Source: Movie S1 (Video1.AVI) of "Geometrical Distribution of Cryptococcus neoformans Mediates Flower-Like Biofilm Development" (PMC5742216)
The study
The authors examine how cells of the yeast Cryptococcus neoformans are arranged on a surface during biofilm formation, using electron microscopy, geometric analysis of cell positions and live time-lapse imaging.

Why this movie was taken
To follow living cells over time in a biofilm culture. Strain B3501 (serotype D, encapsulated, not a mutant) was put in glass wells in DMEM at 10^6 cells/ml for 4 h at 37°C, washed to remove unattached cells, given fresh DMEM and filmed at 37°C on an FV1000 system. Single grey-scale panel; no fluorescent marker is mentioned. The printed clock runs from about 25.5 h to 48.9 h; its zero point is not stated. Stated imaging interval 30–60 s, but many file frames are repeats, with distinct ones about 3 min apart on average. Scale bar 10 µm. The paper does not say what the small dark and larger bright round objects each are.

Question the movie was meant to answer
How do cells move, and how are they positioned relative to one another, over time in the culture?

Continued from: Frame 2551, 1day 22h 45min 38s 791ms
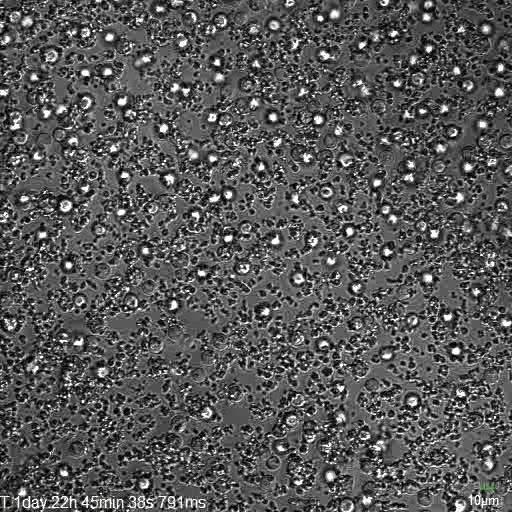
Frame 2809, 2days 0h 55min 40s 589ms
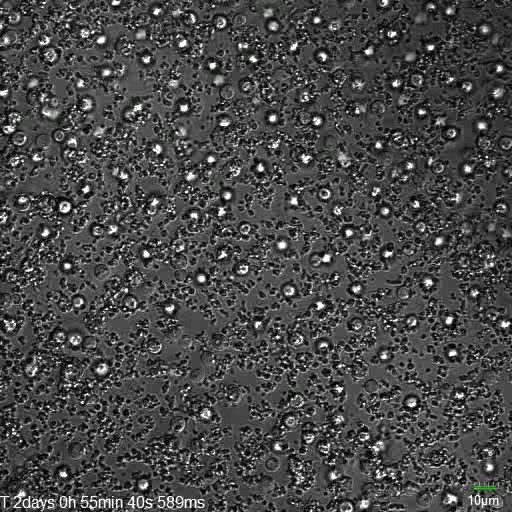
Movement on the usual heading returns across the colony, at the front as well as in the crowded region. Of the yeast-sized cells followed through these two hours about a sixth shift more than 5 µm, and several cover 20–24 µm, mostly in small steps well under 1 µm per minute. Close neighbours and most small bodies stay nearly fixed, and a few new cells cross in from the margin behind. A weak shared load on slowly yielding matrix or tethers would explain this, though neither is visible. It is slower and involves fewer cells than the early streaming.

Two events suggest adhesion between cells. One refractile cell swings about 55° around a stationary neighbour, staying 6–8 µm from it, as if on a flexible link. More tellingly, a cell advancing at the front passes one stationary neighbour, reaches another by about 24 h 35 min, and within minutes the struck cell leaves its site. The two then travel about 7–8 µm together, turning but never parting. The moving cell has thus pulled or pushed a held one free, and the pair probably binds through capsule or matrix. Other contacts end without capture, so binding is not automatic. I see no clear buds.

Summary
*Cryptococcus neoformans* lacks flagella, so attachment, outside forces, matrix and growth determine where its cells lie. Here a persistent, heterogeneous deposit forms: anchored bodies of about 2 µm (identity unknown) that keep their chains and gaps almost throughout, and yeast-sized cells, some held loosely. Until about 10 h 30 min the loose cells stream one way in stop-and-go runs, some of 40–60 µm. About 30 more cells enter than leave across one margin of the view, and the frontier fills from about 3 to 32 refractile cells, mainly by transport. Between 10 h 30 min and 12 h movement falls roughly tenfold and inflow nearly stops. A group shifts backward briefly near 14 h 40 min, long runs return for half an hour before 20 h, local groups break loose near 21 h and 22 h, and directed creep of up to 24 µm follows to day 2, 0 h 55 min. A weak, changing outside bias gated by each cell's adhesion explains most of this. Convection is a good candidate, since the brief reversal fits a fixed tilt poorly, but flow, tethers and matrix are not visible.

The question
The movie answers this largely, though not the causes. Cells move discontinuously and unequally: some hold their sites for hours while neighbours run, mostly on one heading, and settled cells can be released or replaced, as the frames from 11 h 45 min, 22 h 20 min and day 2, 0 h 55 min show. Their positions are not random. At 11 h 45 min and later, refractile cells at the frontier have a nearest neighbour about 15–17 µm away on average, against 12–14 µm for randomly placed bodies of cell size. Pairs closer than 10 µm are several times rarer than chance, and separations of 15–20 µm are more common. This is short-range exclusion, not a lattice, and a minority of cells still touch. Similar cells, sparse frames and the focal shift near 22 h 40 min limit tracking.

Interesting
1. Refractile cells avoid each other below about 15 µm. In DMEM the capsules of two other strains made up about 49–61% of total diameter (PMC4791529), which would give a 5–6 µm body a total width of about 10–15 µm, so capsule contact may set much of the spacing. I am fairly confident of the exclusion, not of its cause; staggered arrival or scattered anchors could add to it. Capsule labelling and acapsular mutants would test this.

2. Before day 2, 0 h 55 min a moving cell strikes a stationary one and the two travel off together, and another cell swings about 55° around its neighbour, staying 6–8 µm away. Both suggest flexible cell–cell adhesion, with moderate confidence for the pair and lower for the pivot, because other contacts end without capture. Optical-tweezer pulling and matrix-binding antibodies could test it.

3. I saw no clear bud emerge and enlarge in over 23 hours, including on about twenty stationary cells that stay in view throughout, and the small bodies did not visibly grow into yeast-sized cells. Growth in this layer is probably slow, or the small bodies are not daughters. Confidence is moderate for the anchored cells and low for the rest, because small buds and stacked cells could be missed. Wall-label dilution, viability staining and species-specific labelling at close z-intervals would distinguish these possibilities.

